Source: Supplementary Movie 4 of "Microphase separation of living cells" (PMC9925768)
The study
The authors seed Dictyostelium discoideum cells (axenic strain AX2) on the bottom of a dish under a millimetre-scale film of HL5 nutrient medium at 22 °C, film them for days as they grow and divide, and study how the cells distribute themselves in space and what controls this.

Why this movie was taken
It is a large-field, day-long view of an untreated culture, starting 40 h after plating. Medium height is 1.5 mm. Transmitted light on a Leica MZ16 binocular with a 1X objective; there is no fluorescent marker. Dark regions are packed, multi-layered groups of cells (aggregates); the light gray background is a lower density of cells. Single panel, field about 8.33 × 6.25 mm. The printed clock is in minutes after plating, from 2400 to 3820 min, about 20 min between frames. The scale bar is labelled 500 µm in the frames (the written legend says 50 µm, which does not fit the field size).

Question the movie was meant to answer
How do the aggregates behave over about a day, individually and relative to their neighbours, in position, size, shape and number?

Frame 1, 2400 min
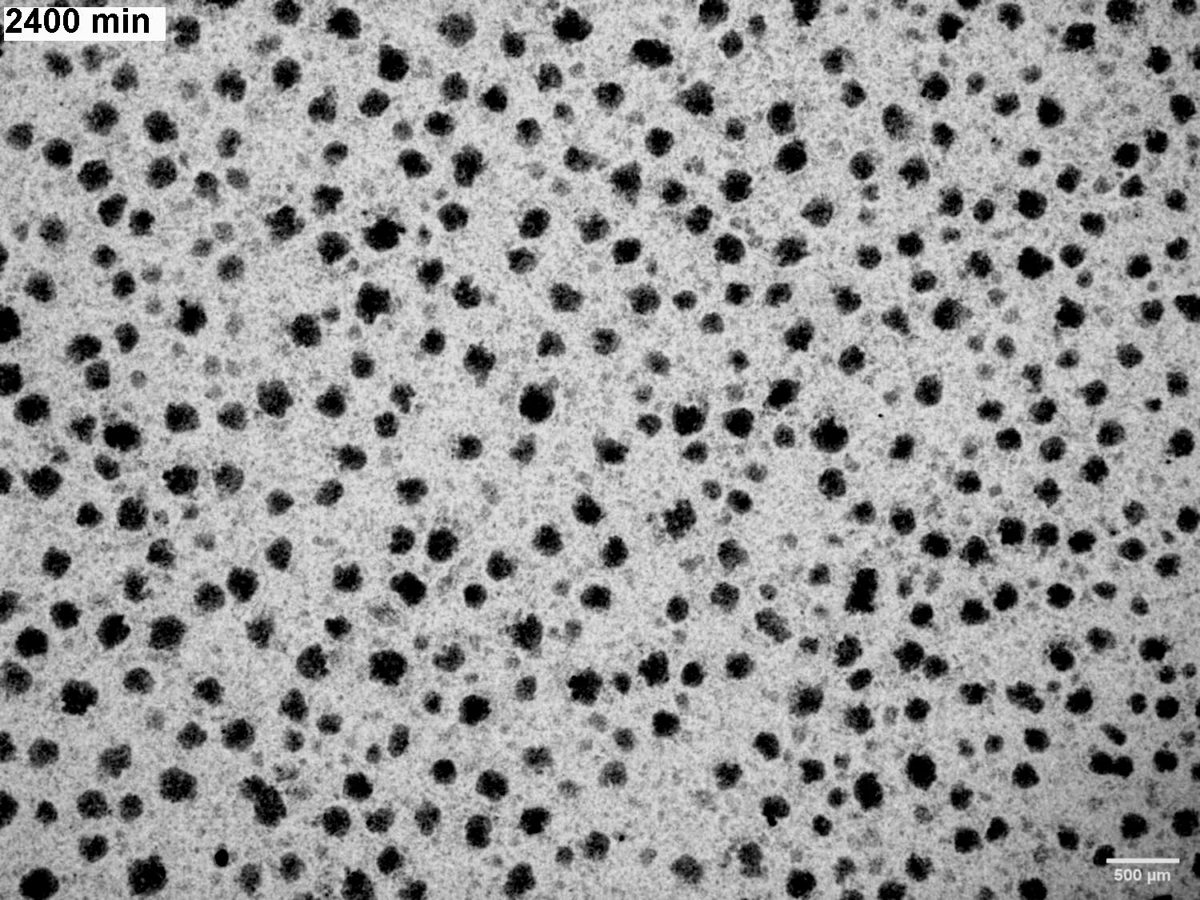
Vegetative Dictyostelium amoebae crawl on the dish floor, feed on HL5 and divide, with doubling times for axenic strains typically around 8 to 12 h. They also respire, so a dense layer must draw its oxygen by slow diffusion through 1.5 mm of still medium. Cells can adhere to each other, and in other work they migrate toward higher oxygen once it becomes scarce [PMC8378850], so growth, cohesion, crowding and oxygen demand could together shape where they settle. Classical aggregation, by contrast, is a starvation program in which cAMP waves draw cells into streams. These cells are in nutrient medium, and no converging streams are visible around the groups, which argues against that program without excluding it. The movie asks whether aggregates persist, drift, merge, split or dissolve over a day.

At 40 h the population has already divided into two coexisting states: about 340 compact, multilayered aggregates, mostly 120 to 215 µm across, and a sparser carpet of cells between them. Each aggregate's nearest large neighbour lies typically about 310 µm away, centre to centre, clearly more evenly spaced than chance would give, though without lattice order. Paler, smaller clusters probably contain fewer cell layers; whether they are growing or dispersing cannot be told yet. Ragged margins suggest cells joining or leaving, and a few elongated or touching aggregates could be fusing or dividing.

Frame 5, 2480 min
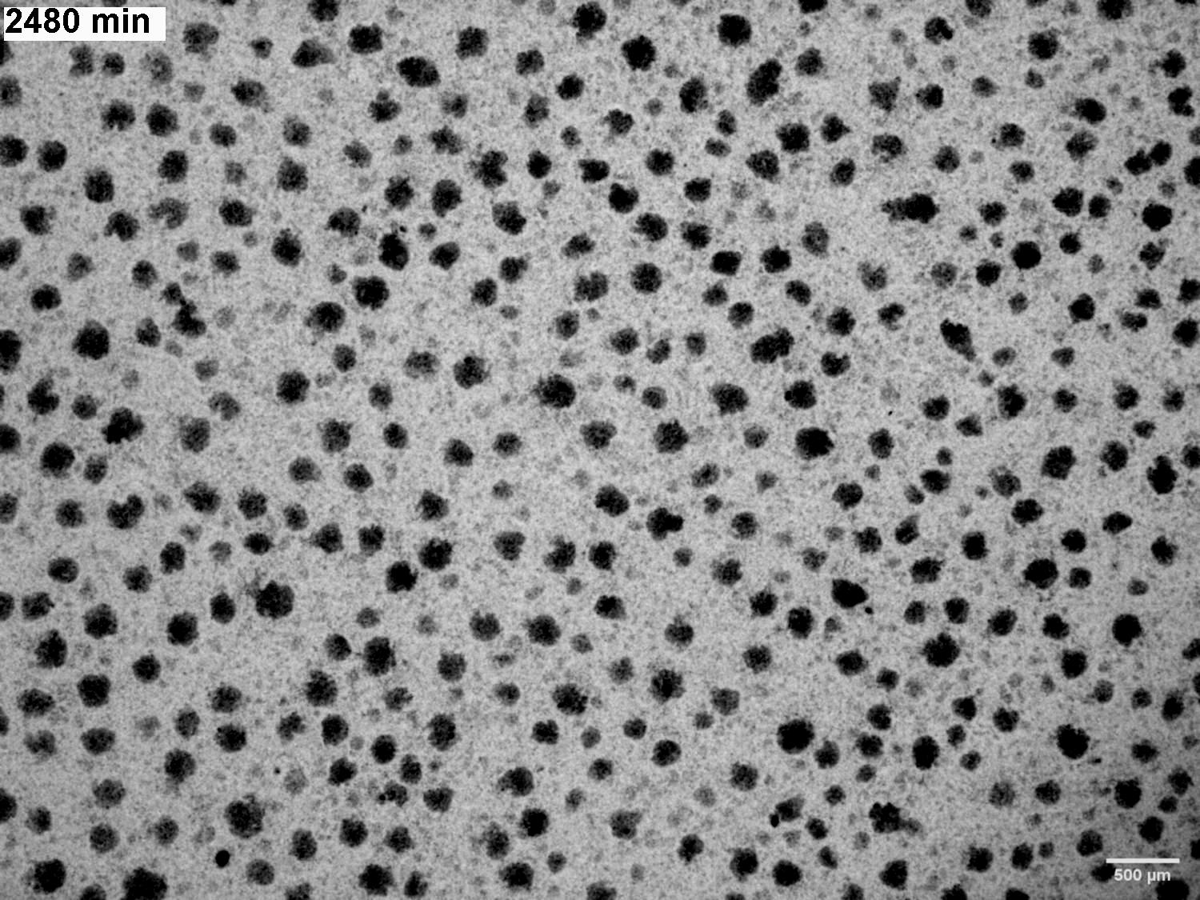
Over these 80 minutes the aggregates behave as motile, cohesive cell groups, and neighbours fuse when they meet. In the upper right of the field, two aggregates about 300 µm apart touch, then become one compact mass within roughly 40 minutes. Another pair there closes up more gradually and merges by 2460 min; 20 minutes later this new body takes in a small, paler neighbour that had stood clearly apart, so its ragged extension is a third group joining. The long, bar-like aggregate seen at 2400 min has drawn in and remains a single body, so it was not caught dividing. This rounding suggests that cell–cell adhesion and active rearrangement act like a surface tension.

Individual aggregates drift in differing directions, most by 60 to 250 µm and typically about 150 µm, or nearly 2 µm/min, while a dark speck on the dish stays put. That argues against stage drift or bulk flow and favours crawling. The interval is far shorter than a typical doubling time, so local enlargement is mostly merging. Yet the field stays crowded with aggregates and pale clusters, and I see no clear split; whether anything replaces those lost to fusion remains open.

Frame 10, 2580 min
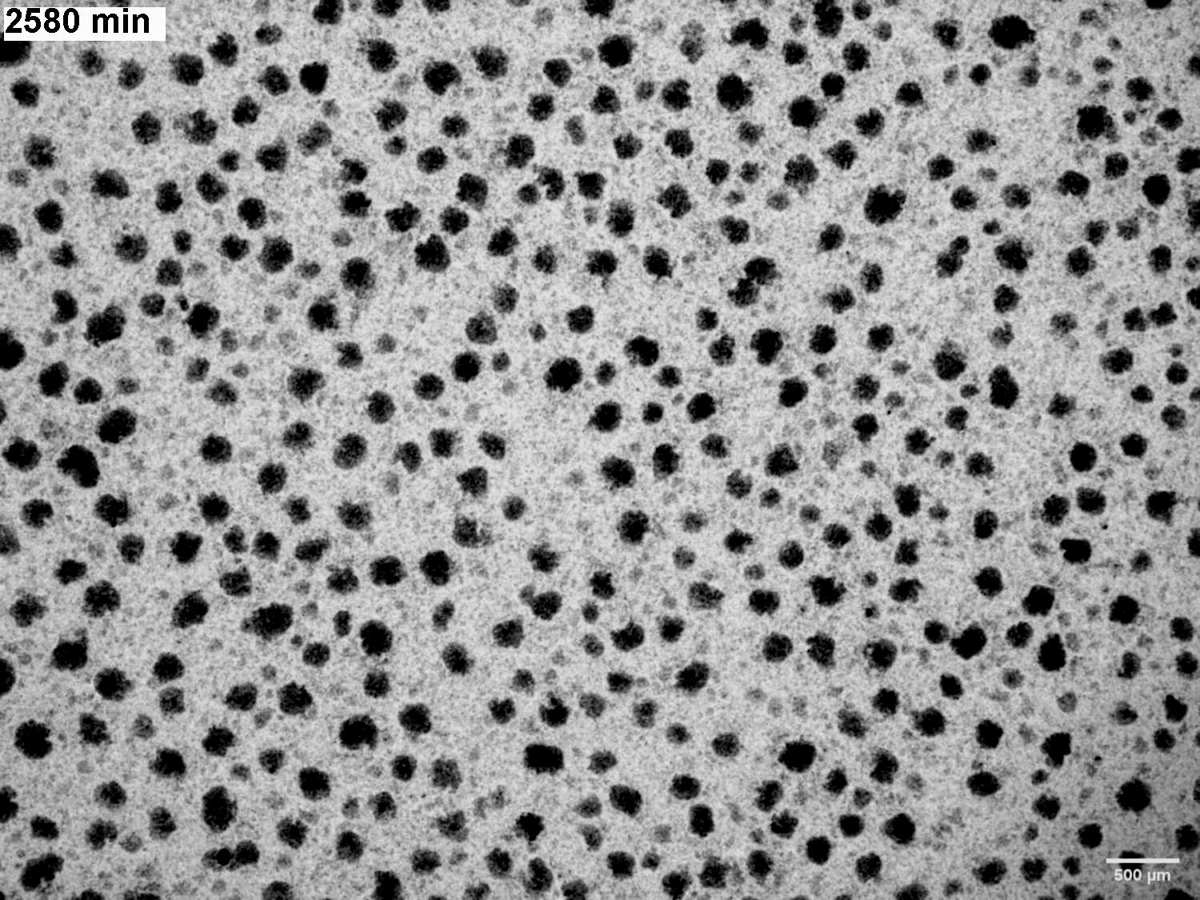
The aggregates keep travelling as cohesive bodies, and the motion now looks persistent rather than a jitter about fixed sites. The large fused aggregate in the upper right advances about 230 µm in nearly one direction at a steady 2 µm/min or so. Single amoebae typically crawl several times faster, so its cells probably pull with only partly aligned polarity.

Fusion continues at very different paces. Two mid-sized central neighbours, roughly 230 µm apart, touch within 20 min and form one darker, compact body by 40 min. Just above them, another pair takes the whole interval to close from about 350 µm and is only now in contact. Nearby aggregates stay apart, so chance encounters followed by adhesion could suffice, without long-range attraction.

Loss of cells may offset this: one large aggregate becomes ragged and smaller as it drifts, and a pale cluster appears behind it. That suggests shedding, but the cluster could have formed independently from the carpet.

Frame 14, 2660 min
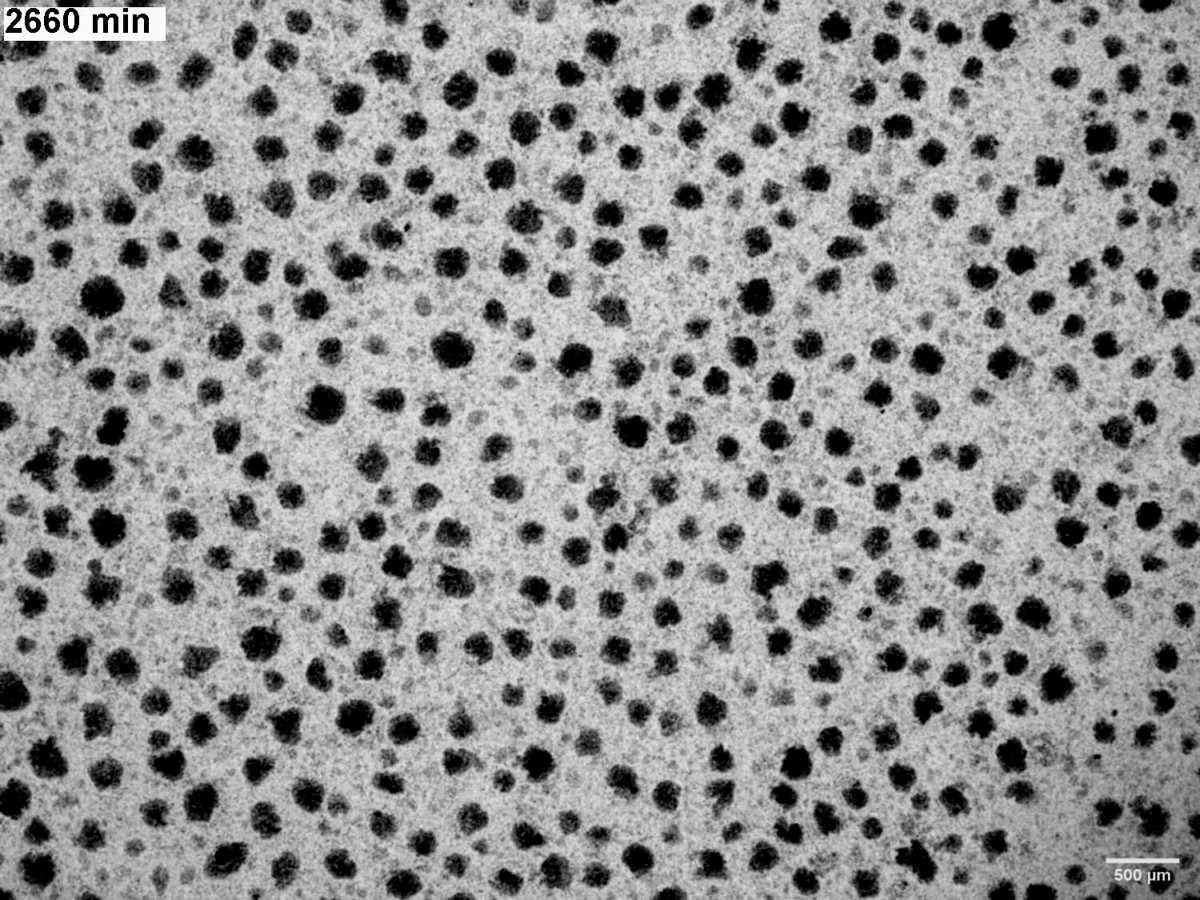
Fusion remains the clearest change, and it follows a repeatable course. In the left-centre of the field, two pairs with centres roughly 280 to 350 µm apart touch, become one elongated body, then round up within about 40 minutes of contact. A third pair near the centre does much the same, and the pair newly in contact at 2580 min is a single body by 2600. The products look darker, so merged cells probably pile into more layers rather than spreading out.

Movement differs between aggregates: one newly fused mass stays within about 30 µm for its last 40 minutes, unlike the earlier persistent traveller. Its cells may now pull in opposing directions, or outside guidance, such as an oxygen gradient, may be more symmetric there.

Cohesion also looks dynamic. A large neighbouring aggregate becomes ragged and notched at 2640 min, then compact again, with no split. One pale cluster between aggregates persists without clearly darkening, so replacement of fused aggregates remains unproven.

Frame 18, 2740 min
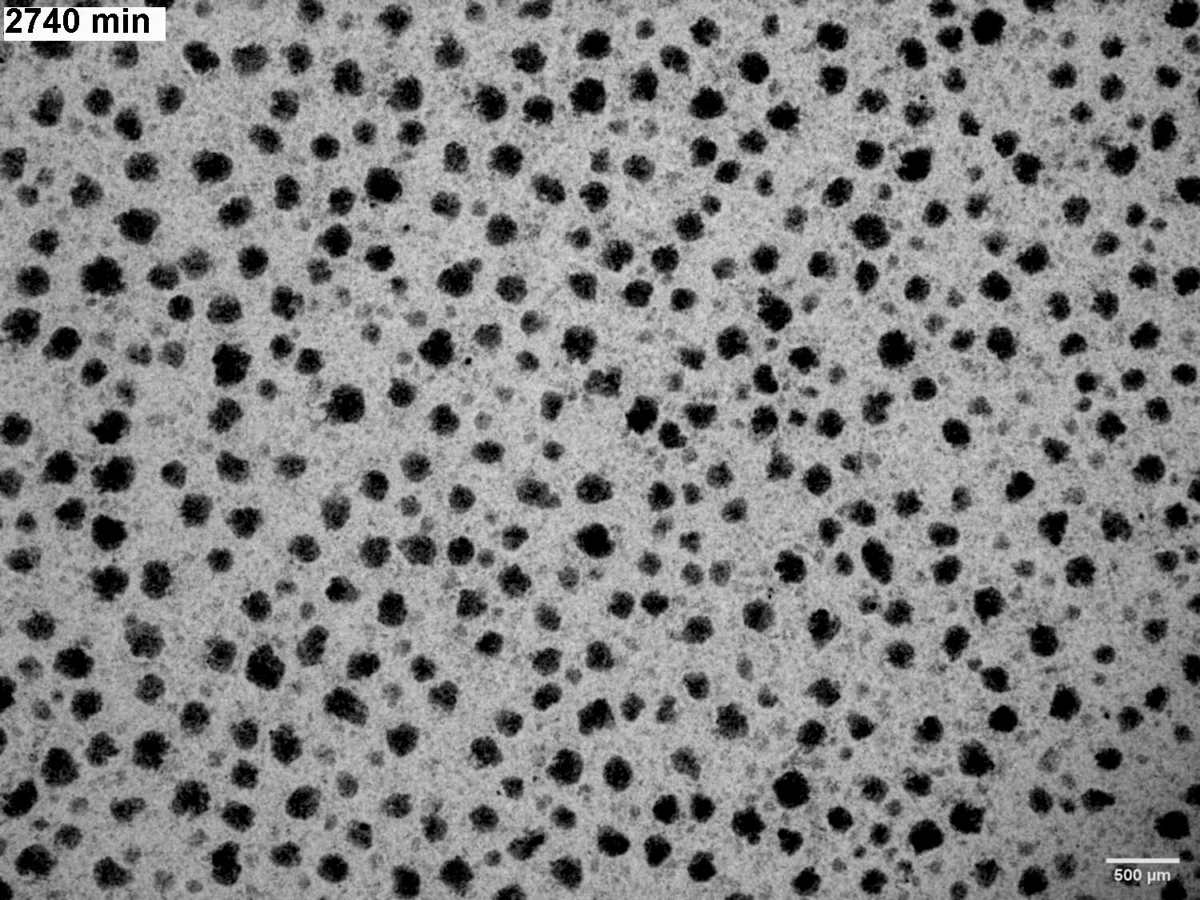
The aggregates keep fusing, and they also loosen and tighten reversibly, as expected of a crawling crowd held by weak, renewable adhesions. In the upper right-centre of the field, two pairs, each starting roughly 300 µm apart, merge into single bodies by 2700 min. One is still elongated then and round 20 minutes later. A central pair does the same later, elongated at 2720 and compact at 2740. Meanwhile a large aggregate and its neighbour close slowly to near contact without merging.

Two smaller central aggregates spread into grainy, ragged patches and then re-compact while moving, one drifting about 250 µm in 80 minutes. So raggedness alone does not show lasting cell loss, which weakens my earlier shedding suggestion. A third has just become pale and mottled, and its fate is open.

One small cluster survives between two larger aggregates, so proximity does not guarantee capture. The field remains similarly crowded, with no clear split; its overall dimming is probably lighting, not denser carpet.

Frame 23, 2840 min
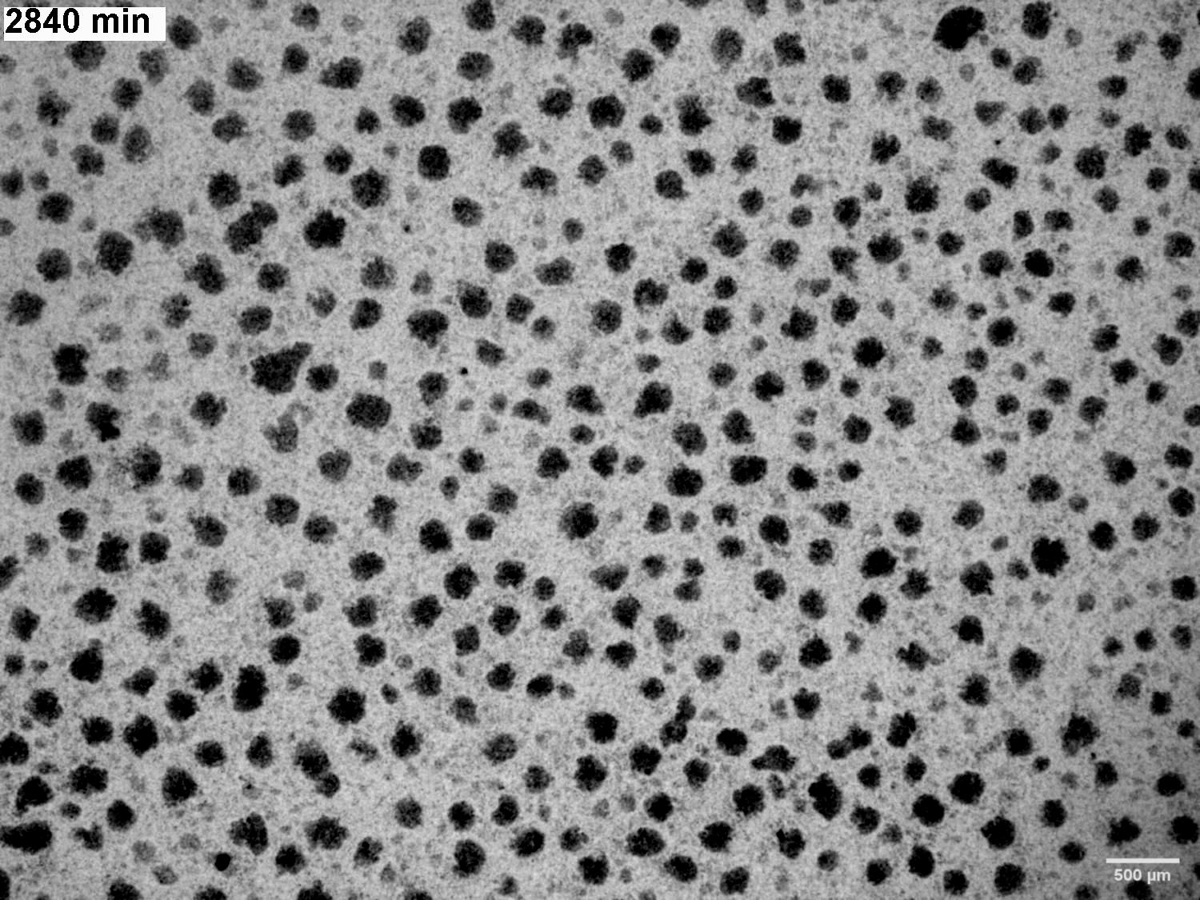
Fusion goes on, and larger bodies are being assembled stepwise. At the upper right edge, two smaller aggregates first join each other; the product, nearly as large as the big aggregate beside it, touches that neighbour at 2800 min, forms one body with it by 2820, and the whole draws into a compact oval about 370 µm long. At left-centre, another large aggregate absorbs smaller clusters but is still lopsided at 2840 min, so its cells have not yet rearranged to a rounded shape.

Near the centre, two adjacent pairs become two compact ovals within about 40 minutes, without joining each other. Just above them, by contrast, two aggregates that were nearly touching at 2740 min move apart to about 360 µm between centres. Proximity therefore does not commit neighbours to fuse, which weakens the case for strong mutual attraction. Their cells may be crawling along different local cues, possibly oxygen, with adhesion acting only on contact.

One aggregate does divide. At the lower left edge, a body about 250 µm long that sits over a small, very dark, immobile lump pinches in two at 2760–2780 min, and by 2800 its halves have left the lump on opposite sides. Cohesion can thus fail, perhaps where cells pull in opposing directions around an obstacle. Pale clusters persist.

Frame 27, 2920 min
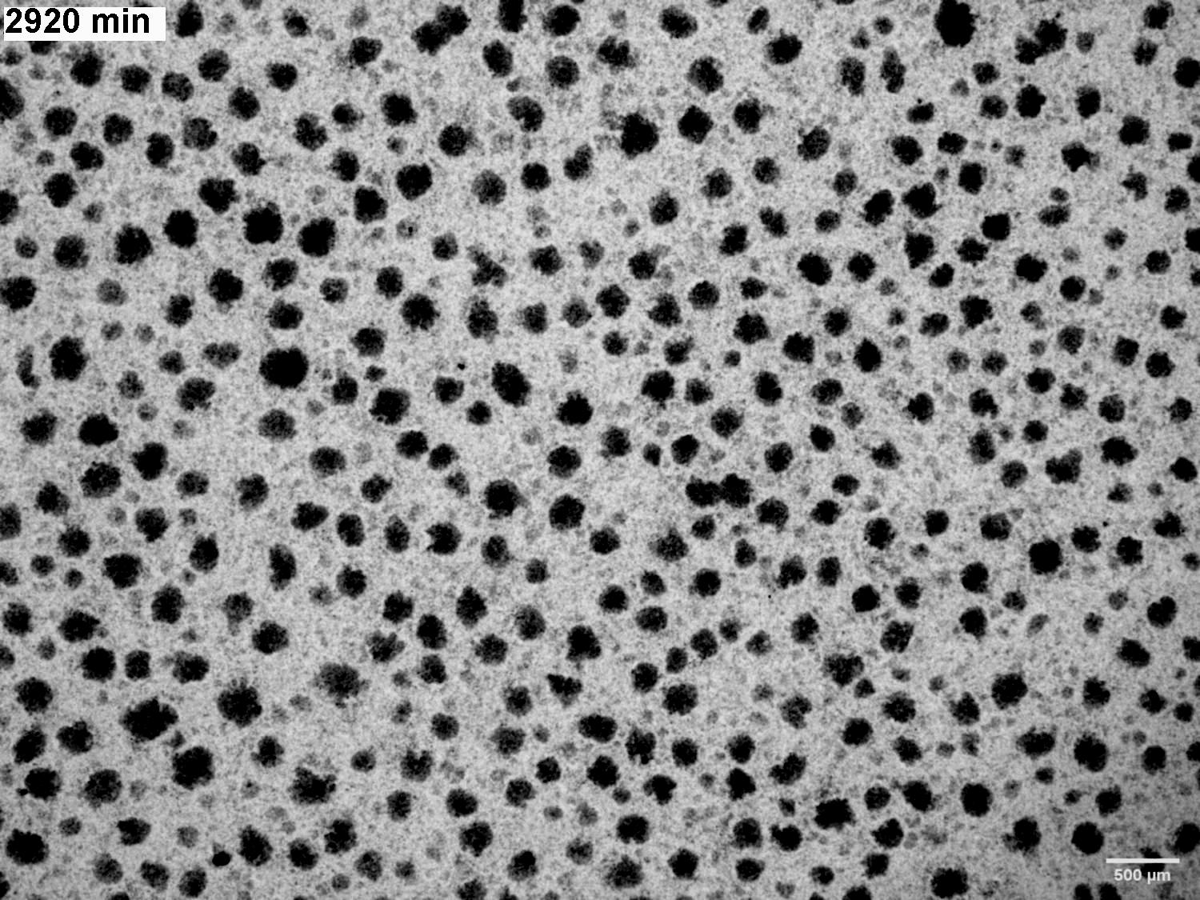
The aggregates keep joining by contact and rounding, without becoming fewer: about 365 fill the field, as at 2840 min, so pale clusters are probably maturing into new aggregates as fast as fusion removes old ones. The two central ovals that had stayed apart at 2840 min now meet. Their centres remain about 430 µm apart until 2880, then close to roughly 230 µm by 2920, where they touch but keep a visible notch. So the earlier separation was only a delay.

Upper-centre, a mid-sized aggregate and two smaller neighbours join at 2880 and form one compact body by 2900, while another aggregate about 400 µm away stays separate. The lopsided left-centre aggregate has rounded up, consistent with cells rearranging under cohesion.

That body and another large one to the right move less than about 50 µm. Opposing pulls may cancel in big groups, though the earlier large traveller shows that size alone does not stop movement. A smaller aggregate becomes ragged and branched at 2920; its fate is open. I see no clear split. Aggregates look darker field-wide from 2860, so a contrast shift is likelier than added cell layers.

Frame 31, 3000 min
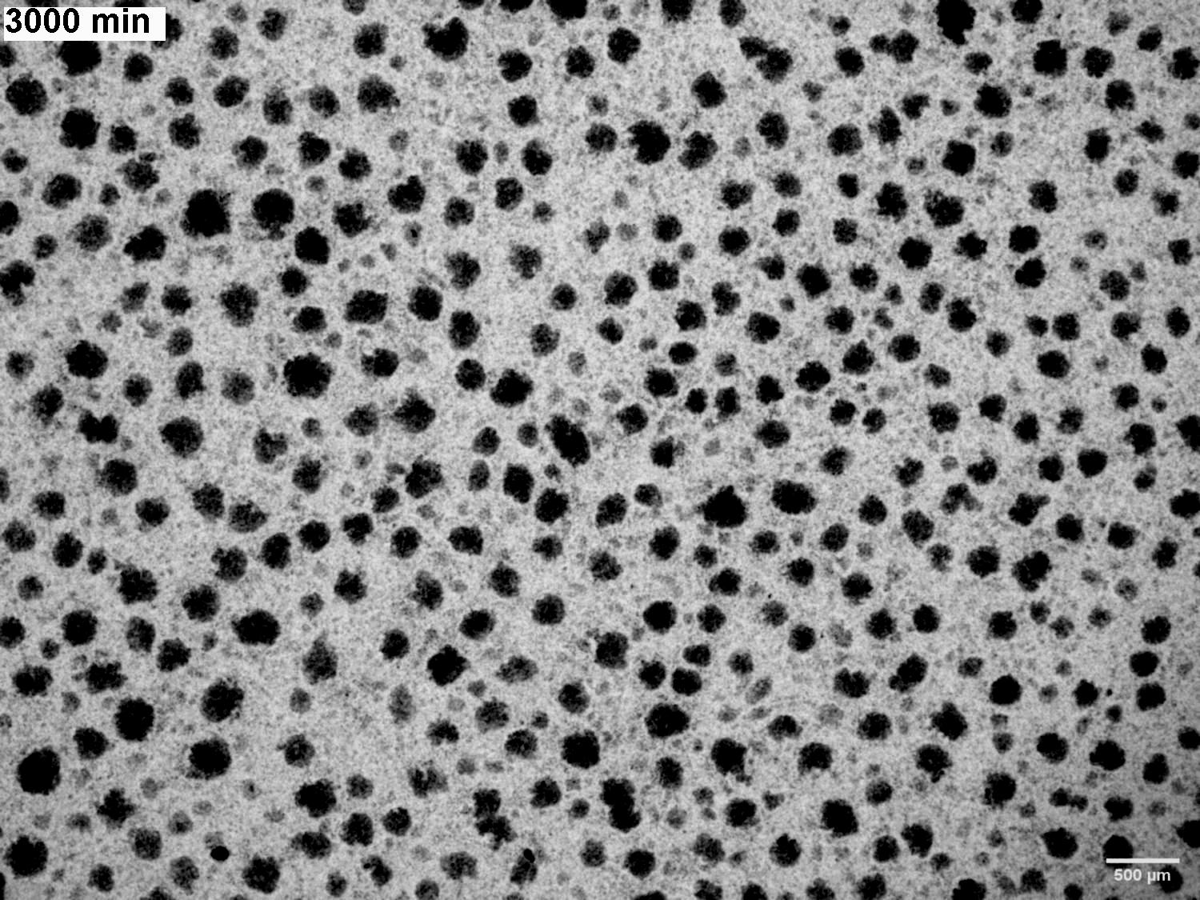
The aggregates keep fusing and rounding, and several that looked unsettled recover. The branched small aggregate is compact again by 2940 min, and a larger one nearby opens into a notched, grainy patch at 2960, then tightens by 3000. The notched central pair is now one body. In the upper left, two large aggregates about 360 µm apart join by 2960 and are compact 20 minutes later. At left-centre, another pair touches at 2980 and forms a single oval by 3000. Fusion does not lock cells in place, though: one newly fused mass is compact at 2960 but grainy-edged by 3000.

The large left-centre aggregate, nearly stationary before, now advances about 160 µm, speeding up, while a speck on the dish stays fixed. Its earlier halt was therefore temporary. It goes with a wider trend: on top of their individual wandering, aggregates across the field now share a bias of about 0.5 µm/min toward the right-hand side, where they are smaller and closer packed, against 0.1–0.3 µm/min earlier. Its cells have probably shifted from opposing to more aligned pulling, and a field-wide gradient, perhaps of oxygen or crowding, could align many groups at once. I see no clear split.

